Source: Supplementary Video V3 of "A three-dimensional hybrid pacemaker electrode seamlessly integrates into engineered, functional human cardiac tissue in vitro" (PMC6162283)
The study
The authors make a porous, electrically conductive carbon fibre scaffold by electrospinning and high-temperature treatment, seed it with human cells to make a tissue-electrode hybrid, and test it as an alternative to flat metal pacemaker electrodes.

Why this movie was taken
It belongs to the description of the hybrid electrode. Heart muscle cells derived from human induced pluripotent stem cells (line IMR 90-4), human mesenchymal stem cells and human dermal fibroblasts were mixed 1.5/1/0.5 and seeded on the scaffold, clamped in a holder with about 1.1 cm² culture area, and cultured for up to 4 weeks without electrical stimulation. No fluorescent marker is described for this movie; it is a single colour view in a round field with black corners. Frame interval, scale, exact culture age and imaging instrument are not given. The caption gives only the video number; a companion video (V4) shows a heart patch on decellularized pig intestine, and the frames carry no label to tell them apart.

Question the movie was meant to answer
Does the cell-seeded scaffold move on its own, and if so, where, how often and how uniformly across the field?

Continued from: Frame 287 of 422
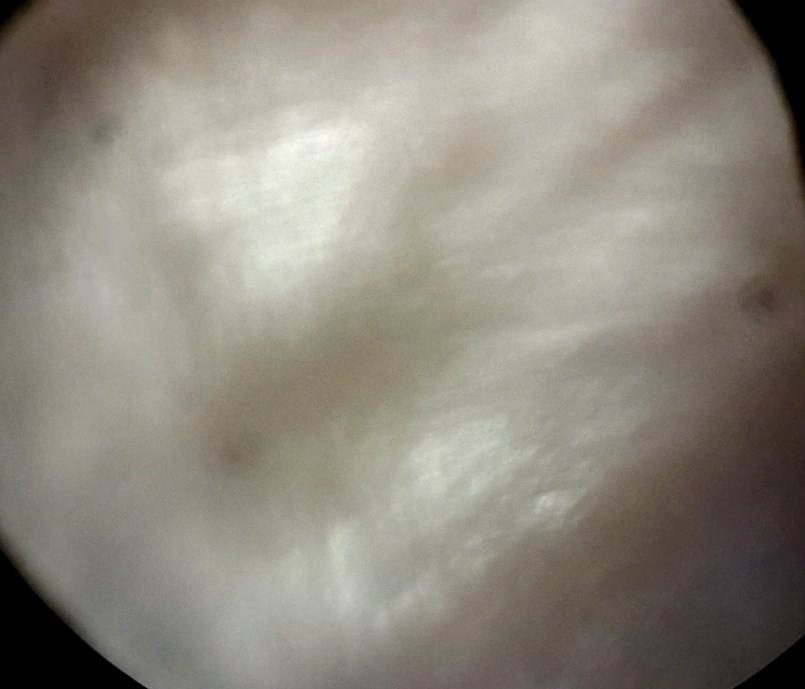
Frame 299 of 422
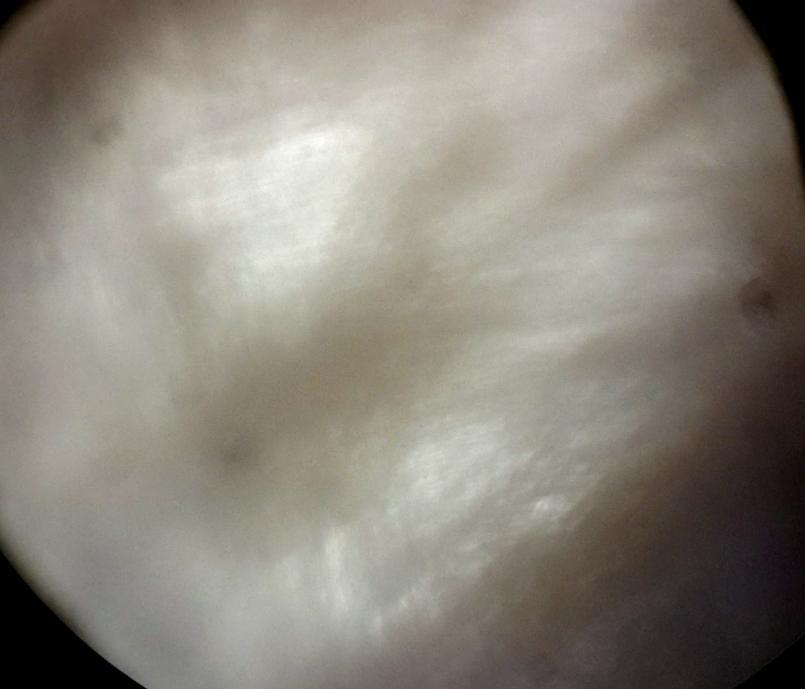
The construct settles into another diastole-like pause. Its cardiomyocytes have probably cleared most of their calcium and released most crossbridges, leaving the matrix and clamp to set the shape. The glint and fanning folds hold nearly still after the first few frames, and the ridge creeps about 1% of the field or less in the return direction. That creep could be the slow, viscoelastic end of recoil, but the specks also drift slightly, so it is not clear evidence of relaxation.

About four fifths of the recovery was over by frame 287, six frames after the peak, and the rest is spread over several more, against about three frames for the outward stroke. The beat therefore keeps the quick-rise, slow-recovery shape of a muscle twitch.

No new beat appears by about 22 frames after the last start, so the next is due almost immediately by the steady 23–24-frame spacing. The far side darkens while the tissue holds, again separating shading from displacement.

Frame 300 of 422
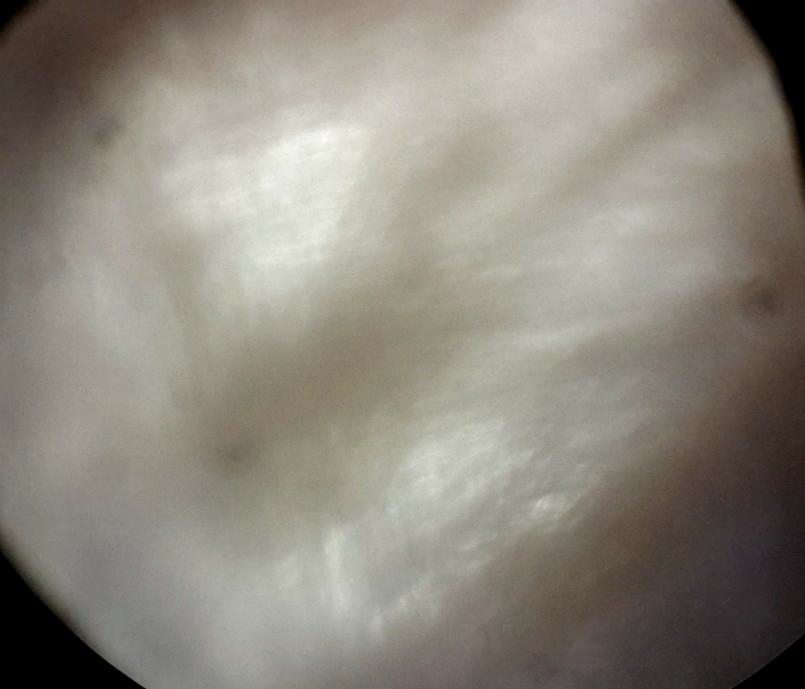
The construct stays in its pause, with no new contraction clearly visible. Its cardiomyocytes are probably at the end of diastole, with calcium low, few crossbridges attached and the membrane close to threshold. The glint and ridge hold their positions to within about 0.5% of the field, no more than the slight shift of the speck beyond the folds. The last start was about 23 frames ago, so the next beat is due now by the steady spacing, and a single frame could miss its very start.

The upper tissue's fine striping sharpens and the far side brightens while the tissue stays put, so this is probably lighting or focus rather than a change in muscle state. As at frame 183, striping can vary without displacement, so it supports a beat only when the ridge and glint also move.

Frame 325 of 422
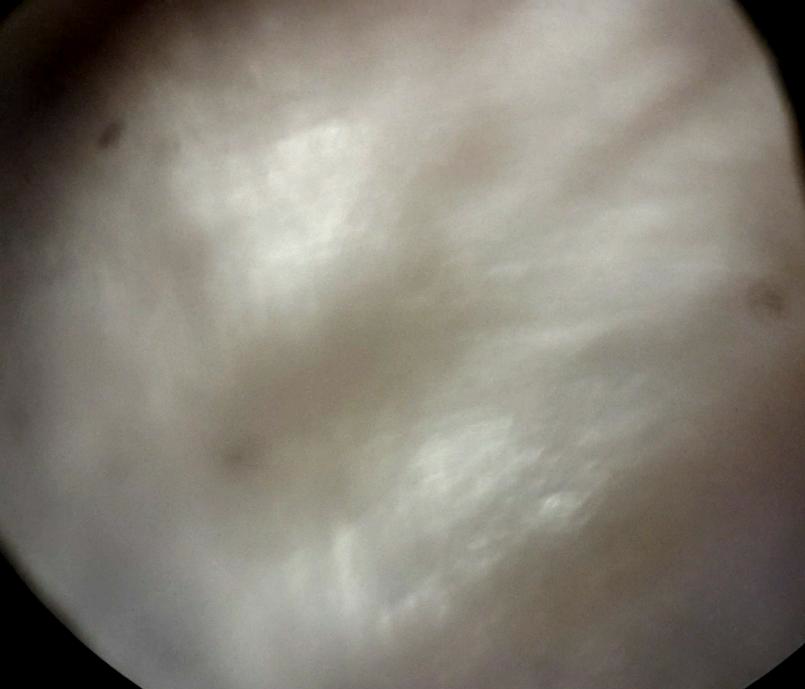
The construct makes another unpaced beat, catching the twitch from rest to recovery: its cardiomyocytes probably fire nearly together at about frame 300, shorten on released calcium, then relax as calcium is cleared and matrix recoils. The ridge and glint are displaced by roughly 3–3.5% of the field at frame 304, still over halfway out at 308, mostly back by 313 and at rest by 321. The specks move about 1% or less, so most of the excursion is tissue deformation.

The outward stroke takes about three frames, while recovery takes more than twice as long, the same quick contraction and slower relaxation as before. The start falls about 24 frames after the previous one.

At 325 the glint is out again by about 1% and the upper striping has faded, timing that fits the next beat beginning, again about 24 frames on. The edge speck has shifted by nearly 1% and the view has begun to enlarge slightly, so this onset is only probable. The far side was already darkening at 321 while the tissue rested.

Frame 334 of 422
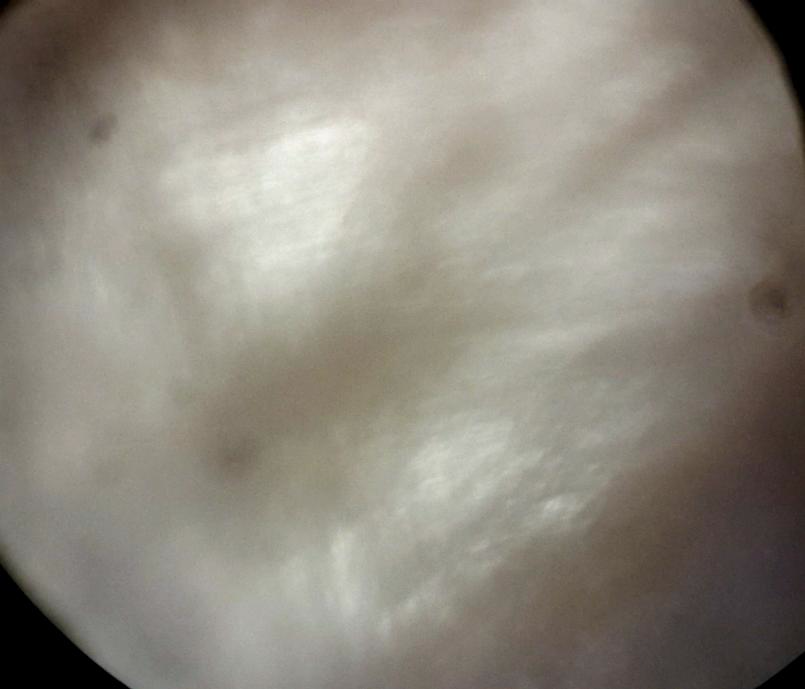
The onset suspected at frame 325 becomes a full unpaced excursion, consistent with the cardiomyocytes firing again, shortening on released calcium and then letting the sheet recoil. The ridge and glint move roughly 1.5–2% of the field farther out by frame 328, stay out through about 331 and are partly to largely back by 333, with the ridge ahead of the glint. The current position is close to that at 325, so recovery may still be incomplete.

The peak comes about 24 frames after the one at 304, again at the steady spacing. The outward movement takes about three frames. The return looks almost as quick here, but the view enlarges by about 2% over these frames, spreading the specks apart as it did around 165, and this distorts the apparent speed of recovery. The beat therefore does not argue against the slower relaxation seen in the undisturbed ones. The speck beside the hollow shifts by less than 1%, so the out-and-back movement of the tissue is still mainly deformation. The upper striping returns with the tissue, again fitting a surface that tilts or changes height.

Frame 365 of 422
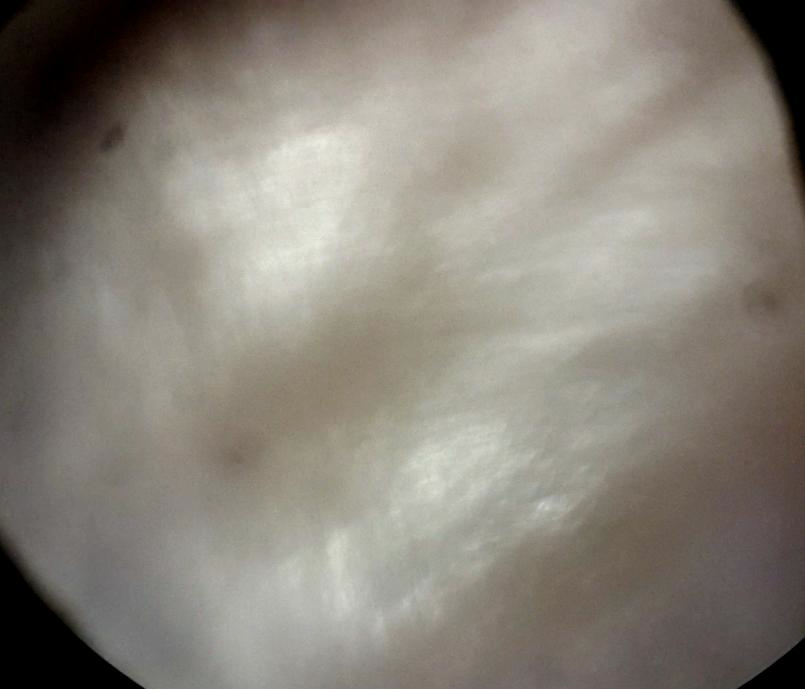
The construct pauses, makes one more unpaced excursion and recovers, consistent with its cardiomyocytes firing, shortening on released calcium, then clearing it as the sheet recoils. The ridge creeps about 1% of the field toward rest by frame 339, perhaps finishing the last recovery, while the view also returns to its usual size. Ridge and glint hold to 347, are partway out at 349, peak near 352 at about 3%, are already on the way back at 355 and nearly at rest by 360, where they remain. The speck beside the hollow barely moves, so tissue deformation is the likelier cause.

The start falls about 24 frames after the previous one, so the rhythm continues unchanged. The outward stroke takes about three frames and the recovery about six, so with the view steady again the twitch shows its usual quick rise and slow relaxation.

The upper striping fades with the excursion and reappears at 360, but softens again now as the upper far side darkens sharply over tissue still at rest, again through lighting or view.

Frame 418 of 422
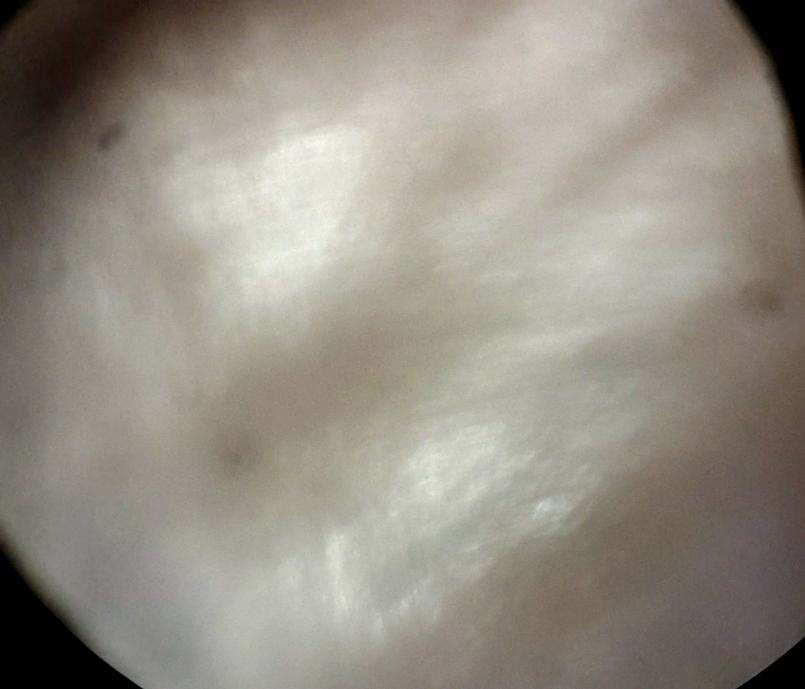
The construct makes two more unpaced excursions and recovers from each, consistent with its cardiomyocytes firing, shortening on released calcium and then clearing it as the sheet recoils. The ridge and glint start out near frames 372 and 395.5, are on the way out at 374, peak at about 376 and 400 by roughly 3% of the field, and are back by about 385 and 408; they are at rest now. The starts are 23–25 frames apart, so the unpaced rhythm persists at its earlier spacing to almost the end of the movie. In both beats the outward stroke takes under three frames and the recovery about five. The speck beside the hollow barely moves, and the ridge again travels farther than the folds, so tissue deformation is the likelier cause.

The upper tissue turns blotchy at both excursions and regains its striping between them, supporting a repeated tilt or height change. The far side is darkest at 409, with the tissue returned, so shading again does not track position. Ridge, glint and folds move together, which suits a coupled sheet, but passive pulling by muscle elsewhere could still contribute.

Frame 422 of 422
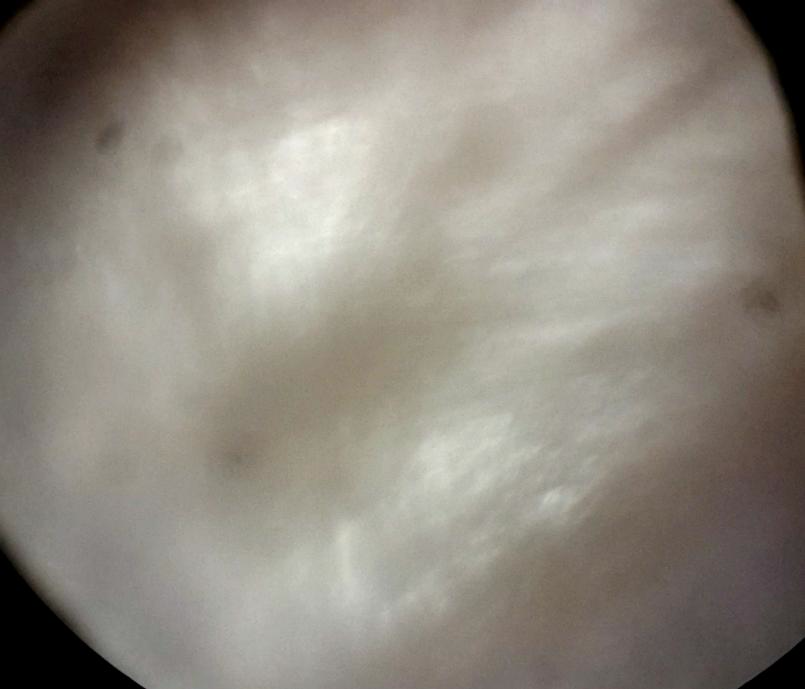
The construct probably starts one more unpaced beat as the movie ends: its cardiomyocytes have likely just fired, and released calcium is shortening the muscle against the stretched matrix and clamp. The ridge and glint hold their resting positions through frame 420, begin to move at 421 and are out by roughly 1.5% of the field now, about half of a full excursion, while the specks stay nearly still. The upper tissue's striping gives way to the blotchier texture over the same frames, as in earlier excursions, again fitting a surface that tilts or changes height. This start comes about 25 frames after the last one, slightly longer than the usual 23–24, and the movie stops before the excursion peaks or recovers.

The construct has therefore kept a regular beat to the last frame, with ridge, glint and folds moving together. That fits a coupled sheet with its own pacemaking, though passive pulling by muscle elsewhere remains possible for parts of the field, and the rate cannot be given without a frame interval.

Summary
In this construct, stem-cell-derived cardiomyocytes probably fire on their own. Released calcium then shortens them, and gap junctions and matrix spread the impulse and force. Fibroblasts and mesenchymal stem cells probably supply and tighten that matrix. None of these molecular steps is visible; the movie shows the resulting surface motion.

The movie opens in mid-stroke and shows 18 excursions, peaking near frames 3, 28, 50, 70, 93, 117, 140, 165, 188, 212, 235, 258, 281, 304, 328, 352, 376 and 400; a nineteenth starts at 421. Starts are about 23.5 frames apart. The one short interval, about 19 frames, spans the jump at 53–54, where the recording probably lost about four frames, possibly with whole cycles. Each beat rises in about three frames, recovers in five to six and is followed by a rest of about 12. Quick rise and slower recovery mark the displaced state as contraction, as in other engineered human heart tissue (PMC10828555).

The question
Yes, the seeded construct moves on its own, without described pacing. How often: once every 23.5 frames, very regularly. No rate follows without a frame interval; at an ordinary 25–30 frames per second it would be about 64–77 beats per minute, near the 71 reported for unmodified cells of this kind (PMC10105952). Where and how uniformly: all trackable tissue moves at once toward the fan of folds, but by unequal amounts, from about 3.3% of the field at the ridge to 2.2% at the far folds. The tissue between them shortens by nearly 2%. The nearly steady specks argue against camera shake, and the internal shortening argues against simple movement of the dish or holder. The smooth hollow and blurred margins cannot be judged, and no initiation site is visible. The companion film labelled as the intestinal patch shows a different specimen, with branching tracks, that also beats regularly; this favours the carbon scaffold here but does not prove it.

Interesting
First, the rhythm is steady: apart from the jump, intervals between complete beats vary only between about 22.6 and 24.4 frames, and the last unfinished one is about 25. A single dominant pacemaker site driving a coupled sheet would explain this better than competing sites. Confidence in the regularity is high, in its cause low. Calcium imaging or electrodes, with and without the pacemaker-current blocker ivabradine, would test it.

Second, the upper tissue's fine striping usually fades when the tissue is displaced and returns at rest. The surface probably tilts or rises as muscle pulls, so part of the motion, and perhaps of the apparent shortening, would be out of plane. Confidence is moderate, because light or focus also changes the striping (183, 300). Optical coherence tomography or side-view imaging would test it.

Third, all regions start and recover within about half a frame of one another. The small lags follow image height alone, equally in contraction and recovery, as line-by-line camera readout would produce, so no conduction wave can be claimed. Either conduction across the view is fast or some regions are towed by active muscle nearby. Confidence in the shared timing is high, in its cause low. Fast optical mapping with a fixed dish marker, repeated with a myosin inhibitor such as blebbistatin and a gap-junction blocker, would separate these.

